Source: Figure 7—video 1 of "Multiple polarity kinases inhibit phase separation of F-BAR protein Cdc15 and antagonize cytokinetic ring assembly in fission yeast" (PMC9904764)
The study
Cdc15 helps attach the cytokinetic ring to the plasma membrane in Schizosaccharomyces pombe. It has a long intrinsically disordered region (IDR) that several polarity kinases phosphorylate. The authors use kinase assays, live imaging, simulations and purified proteins to ask how phosphorylation affects Cdc15.

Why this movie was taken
It is part of the test-tube work; there are no cells. A purified Cdc15 fragment (IDR plus SH3 domain, residues 327–927), made in bacteria together with the kinase Pom1, was labelled with Alexa Fluor 488 and treated with lambda phosphatase to remove phosphates, in 50 mM Tris pH 7.4, 150 mM NaCl, at about 25 µM. The paper calls the round bodies droplets. Fluorescence microscopy, DeltaVision system; one panel, one channel. The display appears inverted, so dark means more labelled protein. No clock or scale bar is visible in the frames supplied; the frame interval is not stated. The file has 329 frames but only about 23 distinct images, so many are repeats.

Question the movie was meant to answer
How do droplets of the dephosphorylated fragment behave over time when they lie close together, and what does this suggest about their material state?

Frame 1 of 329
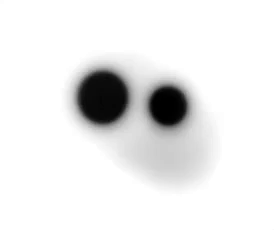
Dephosphorylated Cdc15 IDR-SH3 has separated into protein-rich droplets surrounded by dilute solution. In the fission yeast cell, Cdc15's F-BAR domain binds the plasma membrane, its SH3 domain recruits partner proteins to the cytokinetic ring, and the long IDR between them is phosphorylated by polarity kinases such as Pom1. This fragment lacks the F-BAR domain, so membrane binding cannot be what gathers it here. Removing the phosphates probably takes away negative charge that keeps IDR chains apart, letting many weak contacts hold them together, though this movie has no phosphorylated sample for comparison.

Two condensates of unequal size lie close together but are not touching, with a clear gap of weak signal between them. Both have smooth, nearly circular outlines, as expected if surface tension rounds a liquid, but a gel that set after rounding would look the same. The labelled protein is strongly concentrated inside, though the near-saturated signal prevents comparing their densities. The broad, faint patch beside the smaller droplet is probably another droplet out of focus, at a different height.

The test is what happens on contact: liquid droplets should merge and relax into one sphere, whereas solid-like bodies would stick and keep their shapes.

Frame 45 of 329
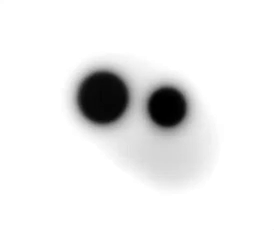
The two condensates stay separate and round, so the contact test has not begun. The larger one holds its position while the smaller one shifts by only a few percent of its diameter, slightly narrowing the gap. That is probably Brownian jiggling or slow drift, with the larger droplet perhaps resting on the glass, and there is no clear sign yet of a directed pull between them.

Neither droplet measurably changes size, so any transfer of protein from the smaller to the larger through the dilute solution (Ostwald ripening) is too slow to see here. Stable size and shape fit both a liquid and a gel.

The faint patch beside the smaller droplet loses about a fifth of its signal. Bleaching should dim all the labelled protein alike, yet the soft rims of the two droplets keep their strength and their outlines do not shrink. If the patch is an out-of-focus droplet, it is more likely moving farther from the focal plane, or perhaps losing protein.

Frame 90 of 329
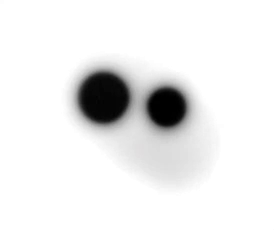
The two condensates drift slightly closer without touching. The larger one now shifts toward its neighbour by about 2% of its diameter and the smaller one moves a little the other way, so the gap shrinks by roughly a tenth. Because the larger droplet moves too, the suggestion that it is held on the glass is weaker. Opposite movements also cannot come from stage drift alone.

Contacts between IDR chains work over nanometres, far too short to pull droplets across a gap this wide. Weak local flow is a more likely cause. Brownian motion is possible, but the gap has narrowed at every new image so far, and random jiggling would be expected to reverse sometimes. The slightly stronger haze between them is no more than their blurred edges would give where they overlap, so it is not evidence of a protein bridge.

Both stay round, with no bulge toward each other and no clear change in size, so their material state remains untested. The faint patch pales again while the rims of the two droplets hold their strength, which fits a body leaving focus or losing protein better than bleaching.

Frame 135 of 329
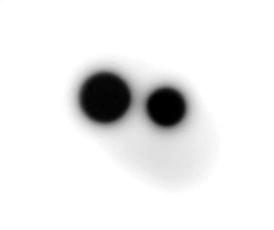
The two condensates keep approaching without touching, and their gap narrows by a little over a tenth again. Most of the movement comes from the larger droplet, which shifts about 3% of its diameter toward its neighbour, while the smaller one moves only slightly to meet it. Simple Brownian jiggling is now unconvincing: the approach has lasted three intervals without a reversal, and free diffusion should move the smaller body more. Slow flow acting on the larger droplet, with the smaller one perhaps held by the glass, is a plausible guess, though one pair cannot prove it.

Both bodies are still nearly round, with no neck of concentrated protein between them, so neither fusion nor clear ripening has begun. Each has gone from slightly broader across the joining line to slightly longer along it since the start. This change is only a few percent, but it may be the first hint of a pull.

The faint patch has lost about 40% of its signal since the start without obviously spreading, while the rims of the two droplets are undimmed. Even bleaching is therefore unlikely; a hidden droplet leaving focus or losing protein fits better. Whether these droplets can flow still awaits contact.

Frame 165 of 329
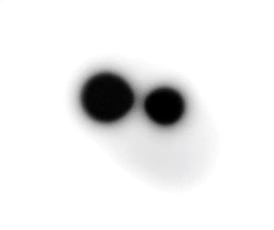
The two condensates now deform toward each other, the first clear sign that their protein can yield and flow. The gap loses more than a third of its width, with the approach quickening late in the interval, and the facing sides become tapered. Each body lengthens slightly along the line joining them and thins across it, so overlapping blur alone cannot explain the change.

Surface tension resists such a departure from a sphere, so something must be pulling. My best guess is that the droplets already touch above or below the focal plane, where IDR chains have begun mixing through a neck and surface tension draws material into it. That would explain the quickening approach better than flow does. No bridge is visible in the focal plane, because the stronger haze in the gap is no more than the overlapping blur of the two edges would give. Spreading along the glass is another possibility.

A rigid solid is now unlikely, but a soft gel could also stretch. Complete merging and rounding would separate these options.

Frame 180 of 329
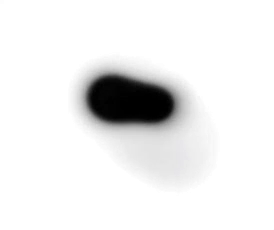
The two condensates have fused into one continuous body, so the Cdc15 fragment flows on contact instead of sticking as rigid beads. The gap is now filled with concentrated protein, and the former neck is already about as wide as the smaller droplet, leaving only shallow dips along the sides. Both outer ends have drawn inward, the smaller droplet's more, shortening the pair by about a seventh.

Fusion lowers the surface exposed to dilute solution. Surface tension is strongest at the sharply curved neck and probably drives protein into it, while weak IDR contacts break and re-form so the chains can rearrange. All this took about one distinct image, far faster than the earlier approach, which strengthens the idea that contact had begun out of focus by the last frame.

A soft gel could join partway and then stall, so rounding to a sphere remains the test. Saturated signal hides whether the two protein pools have mixed.

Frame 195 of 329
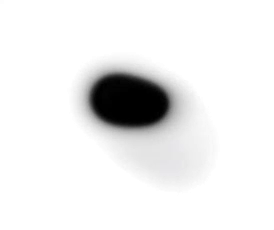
The fused Cdc15 condensate keeps relaxing toward a sphere, and the stalled merger expected of an elastic gel has not appeared. The dips at the former neck are gone: one side now bulges outward, the other is only slightly flattened, and the middle has widened by roughly a fifth. Meanwhile both ends have drawn inward, shortening the body by about a tenth, so its length falls from roughly 1.8 to 1.5 times its width.

Surface tension probably drives this by pushing protein from the curved ends into the flatter middle, while short-lived IDR contacts let the chains slide past one another. The shortening is smaller than in the previous interval, as expected of a viscous liquid whose driving force weakens as its curvature evens out. The end derived from the smaller droplet is still narrower, so rounding is incomplete. A very soft gel, or drag from the glass, could still halt it short of a sphere.

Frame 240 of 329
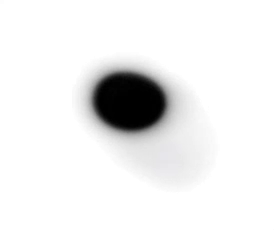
The merged Cdc15 fragment is still flowing toward a sphere, and it has lost the shape of the two droplets that formed it. The flattened side now curves outward, and the end derived from the smaller droplet is almost as broad as the other, leaving a smooth oval whose long axis still lies along the old joining line, to within a few degrees. Length shrinks by 8–9% while width grows by about 10%, so the length-to-width ratio falls from about 1.5 to 1.25. The outlined area barely changes, as expected if protein is redistributed rather than lost.

Most of the rounding comes early in the interval, and the later steps are smaller. This probably reflects surface tension working against viscosity: as curvature evens out, the pressure differences driving flow fade. The weak IDR contacts evidently keep rearranging well after fusion, which makes the elastic-gel alternative less likely. The remaining elongation still leaves room for slight elasticity or drag from the glass.

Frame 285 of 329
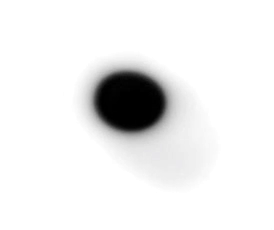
The merged Cdc15 condensate is still rounding, but only slowly, as little curvature difference is left to drive protein from its ends toward its flanks. Its length shrinks by about 2% and its width grows by about 3%, against 8–9% and 10% in the previous interval, while the outlined area stays nearly constant. The length-to-width ratio falls from about 1.25 to 1.2.

In a simple viscous liquid that is already close to a sphere, the remaining elongation should fall by a roughly constant fraction over equal times. Here it roughly halved in the last interval but loses only about a quarter in this one. Something probably resists the final rounding: drag or wetting on the glass, or some elasticity from longer-lived IDR contacts. The condensate has not stalled, so liquid-like behaviour remains the best reading, though a perfect sphere has not been reached.

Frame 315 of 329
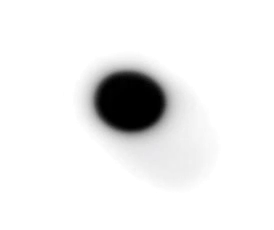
The merged Cdc15 condensate has almost stopped changing shape, but it still creeps toward a sphere. It remains a smooth oval, and its length-to-width ratio eases from about 1.19 to 1.17 over two new images, each a small step in the same direction. Length falls by just under 1% and width grows by about 1%, so the body is not fully arrested, although its rounding is much slower than just after fusion.

The residual elongation strengthens the idea that something resists the final rounding, probably pinning or wetting on the glass, or some elasticity from longer-lived IDR contacts. It does not undo the main result: two droplets joined, lost their neck and became one compact body, so the dephosphorylated fragment behaves as a viscous, liquid-like condensate, though perhaps not a simple liquid. Without a time or size scale, this single fusion cannot give its viscosity, and without a phosphorylated sample it cannot show what phosphate changes.

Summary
The dephosphorylated Cdc15 IDR-SH3 fragment forms dense droplets without the membrane-binding F-BAR domain. Many weak, reversible contacts between chains probably hold the protein together, while surface tension shapes it. There is no clock, so times are movie frames.

From frames 1 to 135, two nearly round droplets stayed separate and nearly kept their sizes while the gap narrowed at every new image, by weak flow or another cause. By frame 165 the approach had quickened and their facing sides had tapered toward each other, suggesting contact out of focus, though no bridge showed in focus. By frame 180 they had become one body with a broad neck. By frame 195 the dips at the neck had gone, with length about 1.5 times width. The ratio fell to about 1.25 at 240 and 1.19 at 285, then crept to 1.17 by 315. This fast joining and ever-slower rounding fits surface tension working against viscosity, with drag, surface pinning or slight elasticity perhaps resisting the last step.

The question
The movie answers the question partly. Behaviour is clear: the two droplets approach (frames 1–135), deform (165), fuse (180) and relax into one compact oval (195–315). The protein can therefore flow and reshape, which supports a viscous, liquid-like state and argues against rigid aggregates.

The material state is less settled. The body is still oval at frame 315, and its rounding slows more than one constant-rate decay predicts, so weak elasticity or glass pinning remains possible. Saturated signal hides internal mixing, and without time or size scales one fusion gives no viscosity. There is no phosphorylated sample, so the movie cannot show that removing phosphate causes this behaviour, or that Cdc15 does the same in cells.

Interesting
1. The merged droplet's outline covers roughly the summed area of the two originals (frames 1 and 315). Two spheres merging into one at constant volume should lose about a fifth of that area. The larger droplet also gave slightly less signal than the smaller before fusion, though a thicker sphere should give at least as much. The droplets may be flattened or wetting the glass, which could also explain the slow final rounding. In other condensates, poorly passivated glass does let droplets spread [PMC11145189]. Confidence is low to moderate, because saturation and blur affect outlines and brightness. Test with confocal z-stacks on passivated glass.

2. The approach speeds up before visible contact: the gap loses only a few percent per new image at first, but about 30% just before fusion, and both bodies slowly change from slightly broad across the joining line to slightly long along it. A hidden neck or a shared film on the glass could pull them together. Confidence is low to moderate, since nothing in focus shows a link. Test with fast z-stacks of many approaching pairs.

3. The faint patch loses about 60% of its signal but hardly moves or spreads, while the rims and outlines of the focused droplets do not dim. Even bleaching should dim both, so a hidden droplet leaving focus or losing protein is more likely. Confidence is low to moderate. Test with unsaturated z-stacks at several light doses.

